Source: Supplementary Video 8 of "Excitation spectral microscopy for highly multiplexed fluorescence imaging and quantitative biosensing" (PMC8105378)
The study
The authors scan the excitation wavelength quickly, in step with the camera frames of a wide-field microscope with one fixed emission band, and unmix the excitation spectrum at each pixel to image several fluorophores or read out biosensors in live cells.

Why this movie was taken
It applies the method to a FRET sensor of macromolecular crowding. Two live COS-7 cells express Clover (donor) and mRuby2 (acceptor) joined by a long flexible linker; a shorter donor-acceptor distance, expected with more crowding, gives higher FRET efficiency. Colour codes the FRET efficiency at each pixel; the colour scale is in the paper's figure and is not printed in the movie. Single panel. At time 0 an equal volume of medium supplemented with 300 mM sorbitol is added (150% osmotic pressure). Each image takes 0.8 s (eight excitation wavelengths at 10 frames per second). The printed clock runs from -20.0 s to 70.4 s. Scale bar 10 µm.

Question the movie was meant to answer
Does the crowding sensor's FRET signal change after hypertonic treatment, and if so how fast, and does it differ between cells or between nucleus and cytoplasm?

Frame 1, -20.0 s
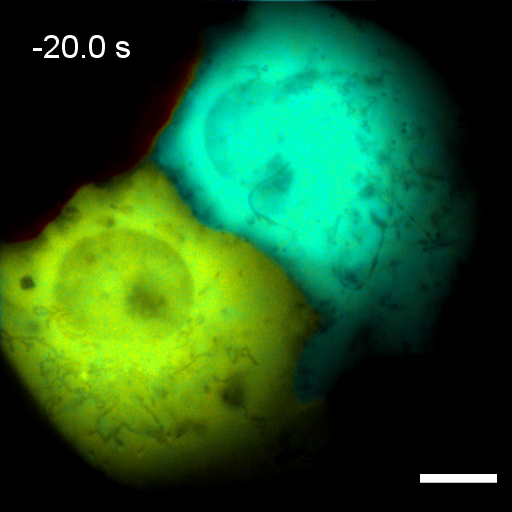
These two touching COS-7 cells are filled with a soluble crowding sensor, Clover and mRuby2 joined by a flexible linker. Proteins, RNA and other macromolecules occupy much of the cell's volume, and tighter packing should favour compact linker shapes, bringing donor and acceptor closer and raising FRET. The added sorbitol will make the medium hypertonic. Cells generally lose water within seconds to minutes of such a step, concentrating their contents, so the experiment asks whether the sensor registers this, how fast, and whether cells or compartments differ.

Now, 20 s before the addition, the cells are at their isotonic baseline. The sensor occupies both cytoplasm and nucleus, but is depleted from the dense nucleolus and from thread-like organelles, probably mitochondria, which appear as dark shapes. Signal fades toward the margins, probably because the cell thins there, so brightness mainly reflects how much sensor lies in the light path.

The FRET readout already differs sharply between the neighbours, yet within each cell nucleus and cytoplasm read nearly alike. Each cell therefore seems to hold its own set point, perhaps through different crowding, although unequal acceptor maturation could also contribute. The lower-left cell probably has the higher efficiency: in the authors' companion movie, cells diluted with water shift the readout away from this cell's value and past its neighbour's.

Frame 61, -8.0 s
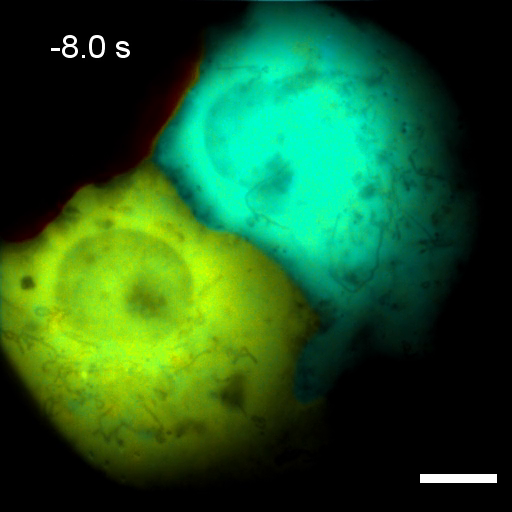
Both cells hold their isotonic steady state: over these 12 s the FRET readout barely moves, and neither nucleus nor cytoplasm drifts away from the other. The cell margins, the shared border and the nuclear outlines also stay put, so there is no sign of net water loss. The gap between the neighbours is therefore stable on this timescale rather than a passing fluctuation, which gives each cell its own baseline for judging the sorbitol response.

The cytoplasm is still busy. The thread-like organelles, probably mitochondria, bend and shift, including the curved one beside the nucleolus of the upper cell and several toward that cell's periphery, while the nucleoli stay in place. Motor transport along microtubules and cytoskeletal jostling probably drive this. Small patches of altered FRET appear among the organelles, mainly below the lower cell's nucleus; these probably reflect organelles moving between successive excitation wavelengths, rather than local changes in crowding.

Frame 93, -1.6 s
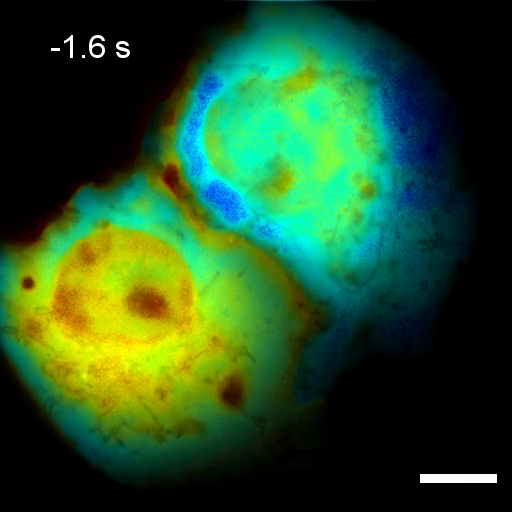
Up to 2.4 s before the nominal addition, both cells hold their isotonic baseline, with FRET, nuclei and shared border all steady. By this image the FRET map has broken into patches in both cells at once. This is probably not a crowding response. Water loss through the plasma membrane should concentrate each cell's contents in broadly one direction, yet neighbouring regions of the same cell shift oppositely: the upper cell's cytoplasm beside its nucleus and outer edge moves one way, and its nucleolus and part of its nucleus the other. The patches follow nucleoli, nuclear rims, vacuole-like bodies and cell edges, where sensor brightness or cell thickness changes steeply.

Dispensing the sorbitol medium probably jolted the cells or the focus between successive excitation wavelengths, mixing motion into the FRET readout. The organelles and cell margins still look as sharp as before, so the displacement probably touched only part of this 0.8 s scan, and the nuclei show no clear shrinkage. A very early osmotic effect could be hidden underneath, so the apparent nucleus-cytoplasm difference in the lower cell cannot be trusted unless it persists.

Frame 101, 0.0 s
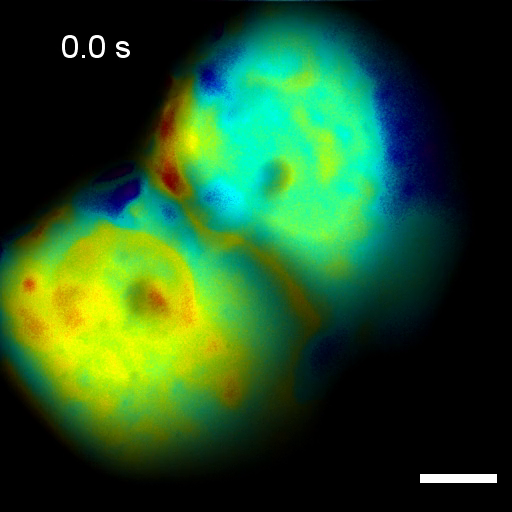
Neither cell shows a convincing crowding response yet, at the nominal moment sorbitol arrives. Water leaving a cell should shift its sensor broadly one way, but FRET still varies patchily within both cells. Both nucleoli now read differently on their two sides, in the same sense, as expected if the whole sample or focus moved between successive excitation wavelengths. The pattern is almost the same as in the image 0.8 s earlier, so the displacement was probably sustained over more than one scan rather than a single knock. The fine, thread-like organelles drop out of view within 0.8 s in both cells and the margins blur, so focus was probably lost; the organelles themselves need not have changed. The extreme values along the free edges and near the cell contact fit the same explanation.

The lower cell's nucleus-cytoplasm difference, mistrusted earlier, has largely faded, leaving a partial nuclear rim, which argues against nucleus-specific crowding. Its nucleus keeps roughly its size and the cells stay in contact, so there is no clear shrinkage, although blur could hide a small loss of volume. The gap between neighbours survives the disturbance, supporting separate cell baselines.

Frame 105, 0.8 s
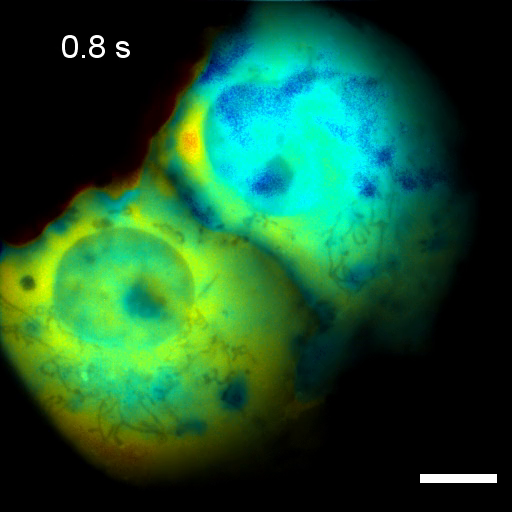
The cells still show no clear osmotic response 0.8 s after the nominal addition; most of this change is probably focus returning while the sample settles. The thread-like organelles reappear in both cells as intact, curved filaments, supporting the earlier view that they had only blurred out of focus.

FRET remains patchy, and in the lower cell the nucleus has swung relative to the surrounding cytoplasm, from similar or slightly beyond it at the rim to the opposite side, with its nucleolus swinging furthest. A reversal this fast is hard to explain by crowding: water crosses nuclear pores freely, so the nucleus would be expected to concentrate along with the cytoplasm. Both nuclei, and much of the cytoplasm, now read beyond baseline toward what is probably lower FRET, opposite to the effect expected of sorbitol.

The lower nucleus keeps its width and rounded outline. Small, sharply bounded low-FRET spots dot the upper cell's periphery, a few of them where the sensor signal has dimmed slightly, so the first water movement cannot be excluded. The neighbours still differ.

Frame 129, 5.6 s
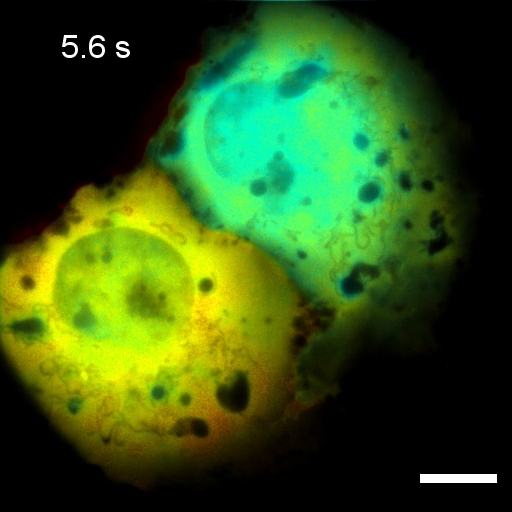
Both cells now appear to be answering the sorbitol: water is probably leaving and their contents concentrating. The patchiness has mostly cleared by 1.6 s, and FRET then shifts smoothly in one direction throughout both cells, still moving at 5.6 s. At first this only undoes the earlier disturbance, but the cytoplasm passes its own baseline at about 3-4 s, toward what is probably higher FRET, as crowding predicts. The nuclei lag: they have only just passed theirs at 5.6 s. The neighbours largely keep their gap.

Sensor-free bodies also enlarge within seconds. Some deepen from dark spots already present before the addition, while others are new and emerge where small spots read abnormally at 0.8 s. They are probably fluid-filled pockets of plasma membrane. In other adherent cells, a rise in osmolarity makes water leaving the cell collect between membrane and substrate and push such vacuole-like dilations into the cell (PMC4490354). Some overlap nuclei, as pockets beneath them would; swelling endocytic vacuoles are an alternative.

The lower nucleus keeps its width and the cell footprint has fallen only about 2%, so volume is probably lost mainly in height.

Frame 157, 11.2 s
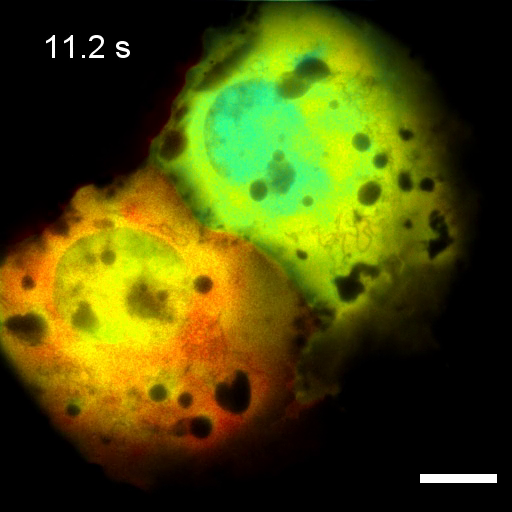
Both cells are still concentrating their contents, probably as water keeps leaving. FRET moves smoothly in the same direction throughout these 5.6 s with no plateau and is now well past baseline everywhere, so the change is hard to explain as recovery from the jolt. The neighbours respond together in time but not equally: the upper cell's cytoplasm, which started lower, moves more than twice as far along the scale in this interval, and the gap between the two cytoplasms falls to about half its baseline size. The cell already at high FRET may have less room to respond, or lose less water; an uneven scale could contribute.

In both cells the cytoplasm is moving further than the nucleus, so the split between compartments widens. Free water passage through nuclear pores therefore does not ensure equal sensor responses. The nucleus may respond more slowly, or chromatin and the lamina may limit its compaction; the two nuclear outlines change little. Different ionic or pH effects on the sensor are also possible.

Several sensor-free bodies enlarge and round up, including one at the lower cell's outer edge, which fits fluid-filled, membrane-bounded pockets or vacuoles. The lower cell's thread-like organelles fade, probably through refocusing or shape change rather than loss.

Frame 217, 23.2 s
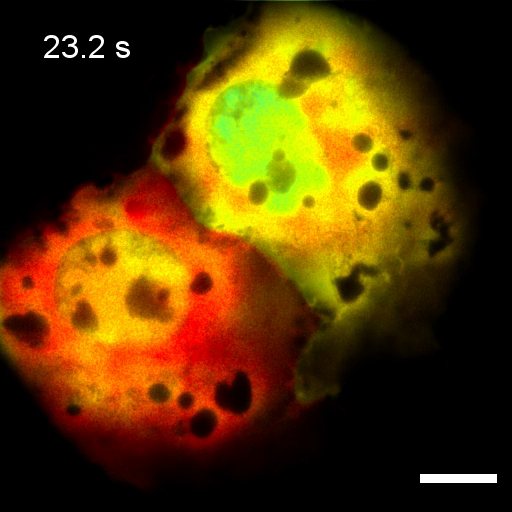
Both cells concentrate further and then slow sharply: about 90% of the FRET shift is reached by 18 s and only a slight creep remains at 23 s, so water loss is probably nearing osmotic balance. The neighbours have drawn much closer on the scale, with roughly two-fifths of their baseline gap left, because the initially lower cell moved further in both cytoplasm and nucleus. The lower cell's cytoplasm, near the end of the displayed range, reads furthest beside its nucleus and near the cell contact, perhaps because crowding or organelle content varies locally.

The nuclei follow rather than resist: each now reads roughly where its own cytoplasm stood at 11.2 s. They slow at almost the same time as the cytoplasm yet stop short of it, which favours a weaker response over a mere delay. The lower nucleus narrows by about 3% and the upper one's free-edge side moves no more than about 0.2 µm, so neither shrinks much in outline. Their interiors become mottled near the rim, probably as chromatin excludes the sensor more strongly.

Most sensor-free bodies keep enlarging until about 19 s and then stop, along with FRET. That shared timing fits pockets filled by the water leaving the cells.

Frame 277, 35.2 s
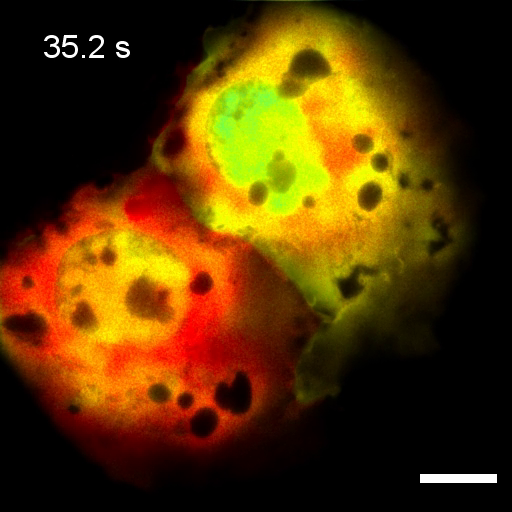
Both cells have nearly stopped concentrating: FRET in most of the cytoplasm and both nuclei changes little over these 12 s. Water flow has probably almost balanced, with the cell interior close to the new external osmolarity. Most of the response therefore fell within about 20 s of the addition. The neighbours settle much closer on the FRET scale than they began, with about a third to two-fifths of the original gap left.

The nuclei do not catch up as FRET levels off. This favours a weaker nuclear response over a mere delay, although slow later convergence remains possible. Small cytoplasmic areas still creep onward, mainly beside the upper nucleus and in the lower cell near the contact, perhaps reflecting local crowding or organelle content.

The sensor-free bodies behave in two ways. Several near the cell edges shrink, and the cleft along the upper cell's free edge partly fills in, while rounder bodies near the nuclei persist. If these are membrane pockets, those at the edges are probably draining outward or being taken back by the cell; fibroblasts reabsorb such invaginations actively over minutes (PMC4490354). The rounder ones may be sealed or better trapped.

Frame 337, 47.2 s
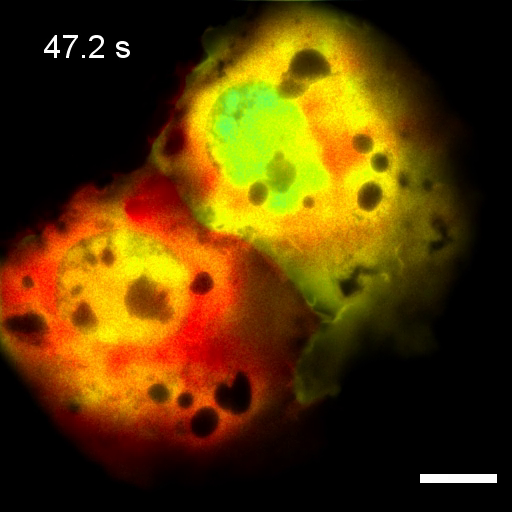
Both cells now hold close to their new, more concentrated state, with water movement across their membranes probably near balance. FRET edges back slightly in all four compartments over these 12 s, most in the lower nucleus. The step is only a little larger than image-to-image variation, but the shared direction makes it worth following. It could be the start of volume recovery: in neuroblastoma cells, crowding readouts begin to relax within tens of seconds of hypertonic stress (PMC10363123). A focus change or acceptor bleaching is also possible, although the untreated cells did not drift this way. The neighbours keep their reduced gap.

The nuclei still do not converge with the cytoplasm, which strengthens the case for a weaker nuclear response rather than a late one, although the sensor's local chemistry could contribute.

Membrane remodelling outlasts the main crowding response. The irregular sensor-free pockets near the upper cell's outer edge keep narrowing, and a small one in the lower cell fades, while rounder bodies nearer the nuclei keep their size. That fits peripheral pockets draining or flattening, with the rounder ones probably sealed or trapped.

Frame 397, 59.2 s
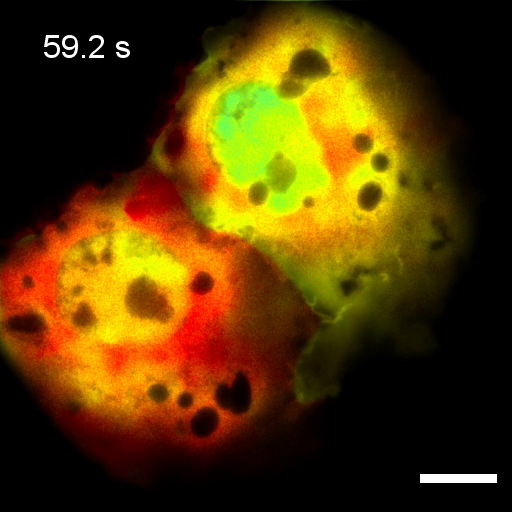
Both cells hold their concentrated state nearly a minute after the sorbitol step, with little net FRET drift in nucleus or cytoplasm over these 12 s. The small backward step persists rather than reversing: the lower nucleus has given up roughly a sixth of its shift since 35 s and the other compartments less. Swings in both directions ride on top, shared by the two cells, so this shows at most a slow, partial relaxation. Each nucleus stays behind its own cytoplasm, and the neighbours keep their reduced gap. About 24 s near plateau makes a merely slow nucleus less likely, but cannot tell weaker nuclear crowding from a different sensor response there.

The membrane is still adjusting. The upper cell's irregular peripheral pockets keep narrowing and fading, and the lower cell's pocket at its outer edge shrinks slightly, while most rounder bodies keep their size. Because FRET barely changes, the pockets are probably draining to the outside, flattening or being reabsorbed, rather than following continued changes in cell volume.

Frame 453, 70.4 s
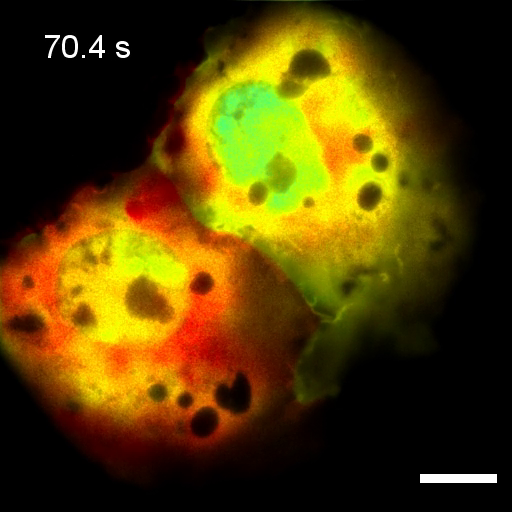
Both cells end the movie still concentrated, about 70 s after the sorbitol, with most of the FRET shift retained. FRET nevertheless slips back further in nucleus and cytoplasm of both cells. The lower nucleus has now lost about a quarter of its shift and the other compartments roughly a tenth or less. This slow slide, under way since about 35 s and absent from the untreated cells, is compatible with the start of ion uptake and water re-entry, but late acceptor bleaching or a focus change could produce it too.

Each nucleus remains behind its cytoplasm and the neighbours keep their reduced gap. Sorbitol therefore shifted each cell from its own baseline within about 20 s, furthest in the cell that started lower, with a smaller sensor response in the nucleus; whether crowding itself rises less there remains open.

The irregular pockets at the upper cell's periphery keep shrinking and fading, while the large round bodies persist. Small dark bodies overlapping the lower nucleus also shrink, so shape and size may predict persistence better than closeness to the nucleus, consistent with small pockets draining or flattening first.

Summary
Two COS-7 cells carry a soluble sensor whose donor and acceptor should draw closer, raising FRET, as macromolecules pack more tightly. From -20.0 to -2.4 s both cells held steady, each at its own baseline with nucleus and cytoplasm nearly alike. Patchy FRET from about -1.6 to 0.8 s probably reflects dispensing, with motion or defocus between excitation wavelengths, although early water loss may hide beneath it.

FRET then moved one way throughout both cells, as expected if sorbitol draws water out. The cytoplasm passed its baseline at about 3-4 s and the nuclei at about 6 s; about 90% of the shift was complete by 18 s, with cytoplasm moving further than nucleus. Sensor-free bodies, probably fluid-filled membrane pockets or vacuoles, enlarged over the same 20 s. FRET then stayed near its plateau but slid back slightly from about 35 to 70.4 s, most in the lower nucleus. Irregular peripheral bodies shrank and large round ones persisted.

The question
The movie answers most of it. FRET clearly changes after treatment: compare -20.0 s with 11.2 and 35.2 s. The half-way point falls at about 8-13 s, but the disturbance around 0.0 s obscures the onset. The neighbours differ at baseline and respond at the same time but not equally: the initially lower cell moves about twice as far along the scale, leaving a third to two-fifths of the original gap. Nucleus and cytoplasm start similar, separate by 11.2 s and remain apart at 70.4 s; the nucleus starts slightly late and then stops short, favouring a weaker response over a mere delay. The authors' hypotonic movie shifts the readout the opposite way, supporting rising FRET here. Its nuclei also end on the lower-FRET side of the cytoplasm, after moving further, which argues against a sensor that is simply unresponsive in the nucleus. Without the printed scale, amplitudes in FRET efficiency are unknown, and the lower cell's cytoplasm nears the end of the displayed range. Two cells cannot show how general this is, and without a crowding-insensitive control, ionic or pH effects remain possible.

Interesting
The sensor-free bodies grow while FRET rises and stop when it levels, then meet two fates: irregular peripheral ones shrink by 70.4 s, while large round ones persist. In other cells, water leaving the cell and trapped against the substrate makes such pockets, which are later actively reabsorbed (PMC4490354). I am confident of the pattern, but unsure of their identity here. A membrane marker, an extracellular dye and a water-permeable substrate would test it.

Nucleus and cytoplasm read alike before treatment yet separate under osmotic change. Refractive-index imaging finds nucleoplasm less dense than cytoplasm in many systems (PMC12356907), so a density difference may become visible to the sensor only when volume changes. Optical-section FLIM with a crowding-insensitive control sensor and a chromatin marker would test this.

The slow backward slide after 35 s may be early volume recovery, as crowding readouts show in neuroblastoma cells (PMC10363123), or late bleaching or focus drift. Untreated cells imaged for the same time, and cells with ion uptake blocked, would separate these.

Cell outlines retract only about 2% despite the large FRET shift. Adhesions may hold the footprint while cells lose height, which is plausible but not visible here. Simultaneous height and FRET measurements would test it.

